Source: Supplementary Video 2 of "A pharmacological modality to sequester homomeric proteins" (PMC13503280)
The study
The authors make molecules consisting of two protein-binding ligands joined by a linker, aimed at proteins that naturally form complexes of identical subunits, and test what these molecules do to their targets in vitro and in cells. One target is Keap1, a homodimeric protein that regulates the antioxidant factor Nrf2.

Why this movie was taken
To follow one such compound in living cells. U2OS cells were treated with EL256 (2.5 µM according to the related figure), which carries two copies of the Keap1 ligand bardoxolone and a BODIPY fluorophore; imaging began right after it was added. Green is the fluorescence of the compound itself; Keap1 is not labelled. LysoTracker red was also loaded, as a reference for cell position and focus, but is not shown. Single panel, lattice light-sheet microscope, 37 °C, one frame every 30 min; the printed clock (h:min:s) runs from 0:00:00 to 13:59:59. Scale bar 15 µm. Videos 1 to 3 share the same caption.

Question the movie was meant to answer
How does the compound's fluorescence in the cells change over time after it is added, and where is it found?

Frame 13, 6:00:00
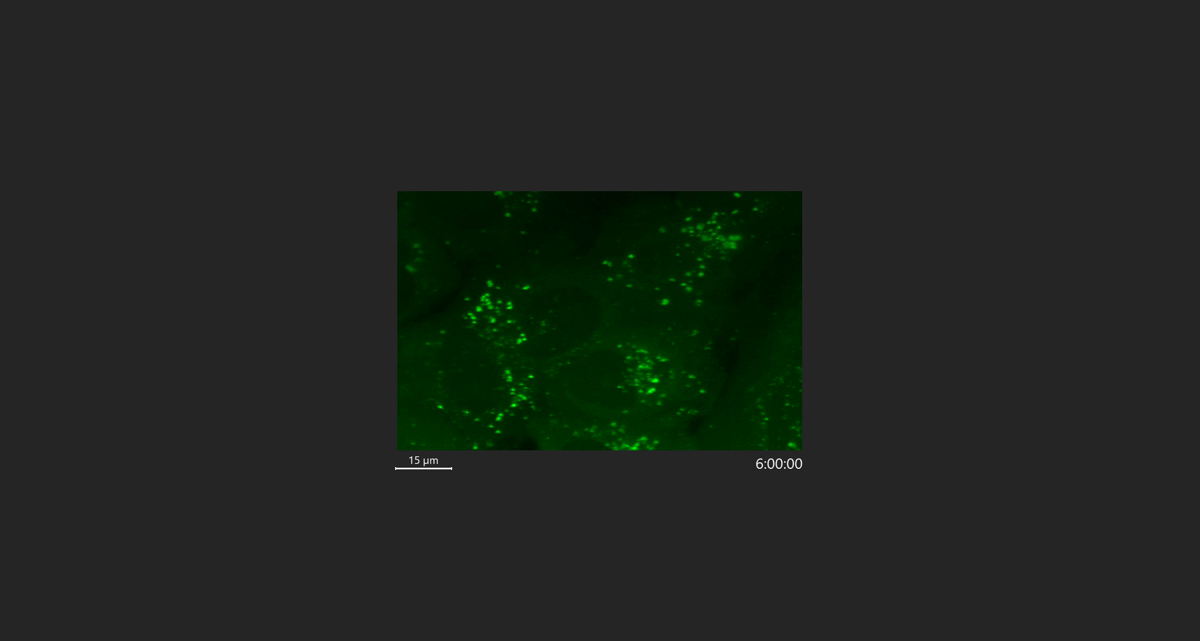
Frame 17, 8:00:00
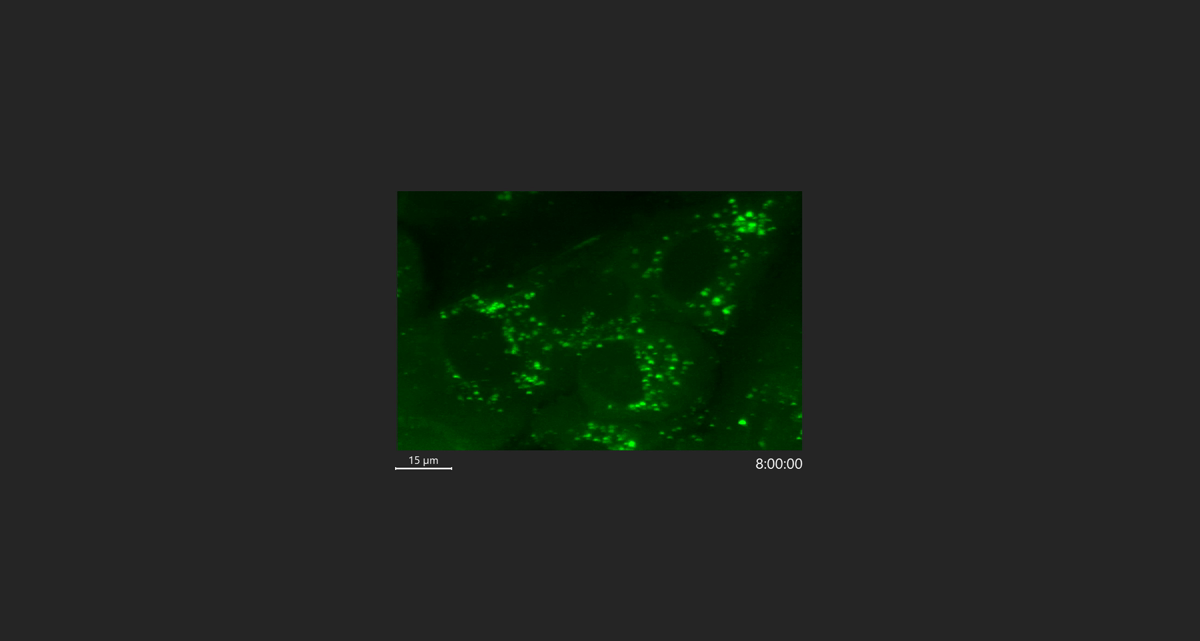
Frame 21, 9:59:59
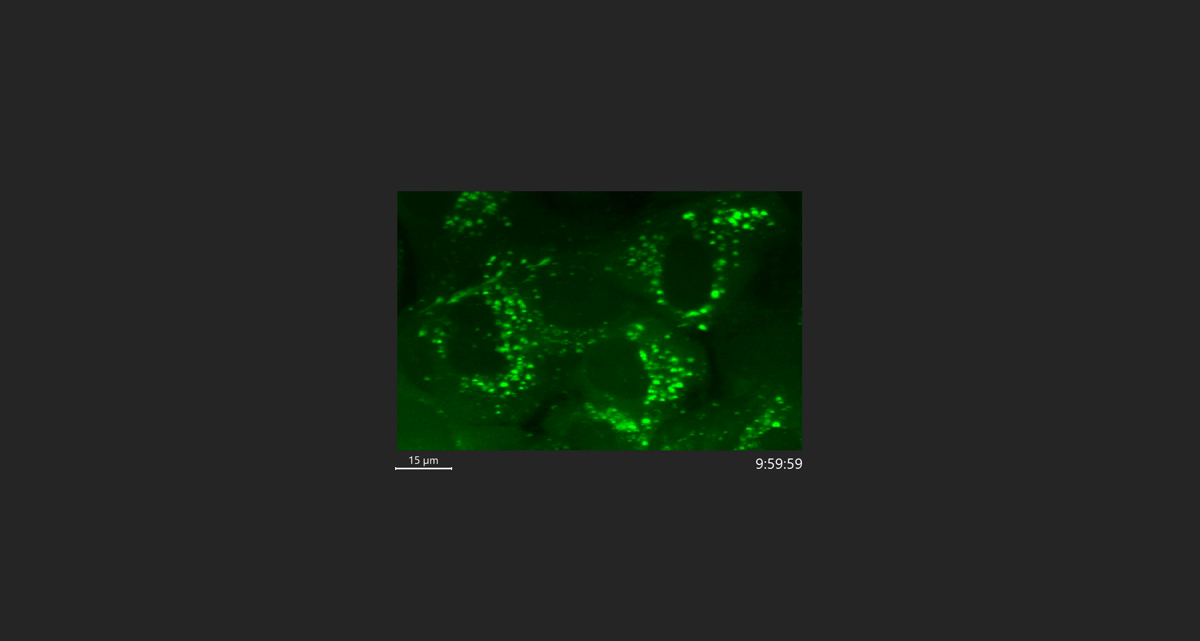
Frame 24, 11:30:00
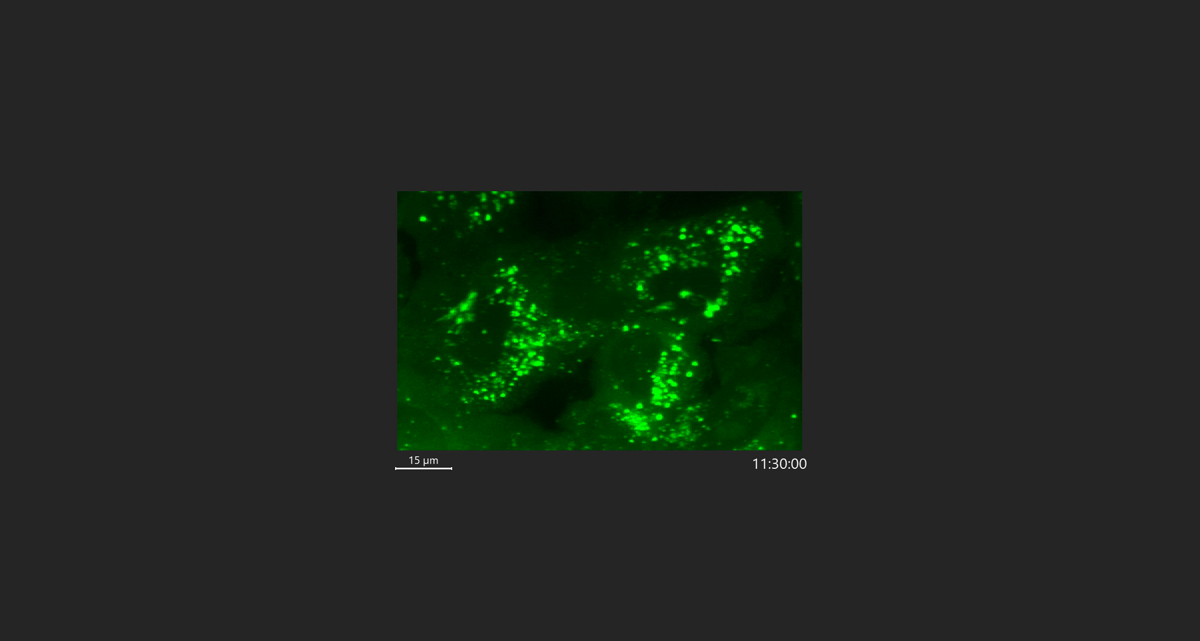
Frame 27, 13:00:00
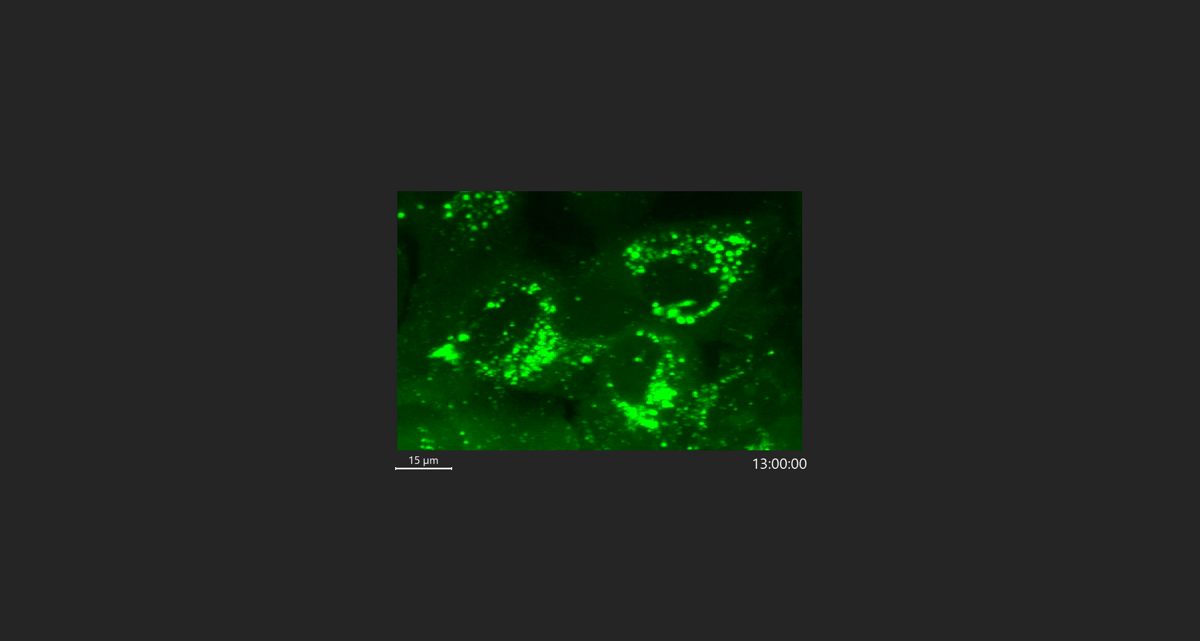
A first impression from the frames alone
A second loading phase: puncta brighten for hours while the diffuse pool lags. Seen: from about 7:00 to 11:30 the puncta keep brightening, and some enlarge to about 2 µm, while the diffuse signal rises much less. The two rose more nearly together between 4:00 and 6:00. Simple equilibration of a membrane-permeant compound would be expected to slow both together. Inference: the cells may have changed their trapping capacity. Options are more or larger lysosomes, autophagic delivery of compound-bound Keap1, growth of Keap1 assemblies, or a fluorescence gain inside the puncta. Nrf2 or stress-driven transcription would act on this hour scale, but nothing in the movie reports it.

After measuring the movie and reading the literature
Compound-filled spots outgrow haze; second phase unproven
In cells given a glowing Keap1-binding compound, bright spots gain light faster than the faint background from about 4 hours onward; the climb often steepens briefly between 6.5 and 9 hours, but this is uneven between cells and may be partly instrumental, and the paper already describes the growth of the spots.

EL256 joins two bardoxolone groups to a BODIPY dye. In U2OS cells it appears as cytoplasmic haze and bright perinuclear puncta. The first reader proposed that after about 7 h the puncta enter a second loading phase while the haze lags, and that cells may have changed their trapping capacity. The tests that would decide this (single-ligand and BODIPY-only controls, inhibitors, washout, raw volumes) cannot be run on these movies.

The disparity is real. From 7 to 11.5 h puncta gain 2.6-fold and haze 1.47-fold here, and the puncta/haze ratio rises in 3 of 3 fields and in 6 to 9 of 9 subregions, depending on threshold. The measure recovers artificially brightened puncta and changes by at most 8% under display gain. But puncta already outpaced haze at 4-6 h in all three movies, contrary to the first reader.

A distinct second phase is unproven, and the evidence is mixed. The ratio climbs faster at 6.5-9 h than before in 7 of 9 subregions, three with z above 2; yet Video 3 as a whole does not change, one of its regions slows, and in 7 of 9 subregions the slope falls again after 9 h. Only one subregion, the upper main cell, has a supported upward break at 6-8 h; Video 3 turns up at 8-10 h and Video 1 flattens at 8.5 h. Enlargement to 2 um is not shown: fittable spots stay near 0.8-1.0 um, the largest 1.85 um, and the brightest are clipped.

Imaging contributes. Frame-to-frame brightness changes correlate across the three fields, the ratio still correlates at 0.40-0.57, and all fields step up together at 3:30, including their darkest pixels. Absolute bursts should not be read as biology. Puncta are visible at 2:30 when the display is brightened, earlier than the 4.5 h given in the paper.

The best explanation is continued capture by a punctate sink, varying between cells. This is inference: a constant-rate sink fitted worse than a line in 9 of 12 regions, so the rate law is open. The paper identifies the sink with Keap1 assemblies, supported by colocalisation at 20 h; endolysosomes are not excluded, since LysoTracker is not reported.

The paper already states slow uptake and hours of formation and expansion of puncta, and punctate drug loading over time is known for other compounds. What is left is a brief, uneven steepening that needs raw volumes and controls. Low interest.

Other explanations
1. True change of trapping capacity at about 6-8 h (lysosomes, autophagy of Keap1, Nrf2 programme), about 10%. For: 7 of 9 subregions steepen, 3 with z>2; NQO1 is induced at 20 h. Against: Video 3 unchanged, steepening short-lived in 7 of 9, timing differs between fields, no reporter.
2. Shared focus or acquisition change producing most of the 6.5-9 h steepening, about 10%. For: ratio changes correlate 0.40-0.57 across fields. Against: Video 3 does not steepen then; pure gain cannot raise the ratio.
3. Fluorescence gain inside puncta (environment or breakdown product), about 5%; untestable with one colour.
4. Cell movement, rounding and clustering in the projection as main cause, about 5%; fixed regions leave it open, above all for the upper cell.
5. Nothing above, about 5%.
Separately, what the puncta are: Keap1 assemblies (colocalisation at 20 h) or endolysosomes; LysoTracker was recorded but not reported.

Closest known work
Nearest: PMC13503280 (source, opened): same movies, slow uptake then formation and expansion of puncta over hours. Left over: only the uneven, brief steepening of the puncta/diffuse ratio, unproven. PMC8440717 (opened, passages): fluorescent molecular tweezers give diffuse plus punctate signal increasing with time, puncta in late endosomes/lysosomes; other compound and cells; no second phase in the passages read. PMC5590147 (opened, passages): nintedanib foci brighten with time, lysosomal; uptake followed over about 2 h in the passages read. PMC7782522 (opened, passages): Keap1 moves to p62 bodies of 0.5-3 um; no compound fluorescence. PMC8016958 (opened, passages; commentary on Slabicki 2020): BI-3802 drives reversible BCL6 foci; protein labelled, not drug. PMC12238652 (abstract only): Keap1 retained in p62 bodies when autophagy fails.

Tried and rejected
Fixed-threshold segmentation: exaggerates late gains as dim puncta cross the threshold; replaced by a relative threshold with controls and repeated at three thresholds. Uptake-rate peaks at 7-9 and 10-12 h shared by all movies: not taken as biology. Constant-rate sink fit: not preferred. An earlier reading that no other movie steepens at 6.5-9 h was too strong and is withdrawn. Break search limited to 5-10 h hit its edge for some Video 3 regions; repeated over 4.5-12 h. Overlap of the fields: none found. Spot growth: small, limited by clipping.

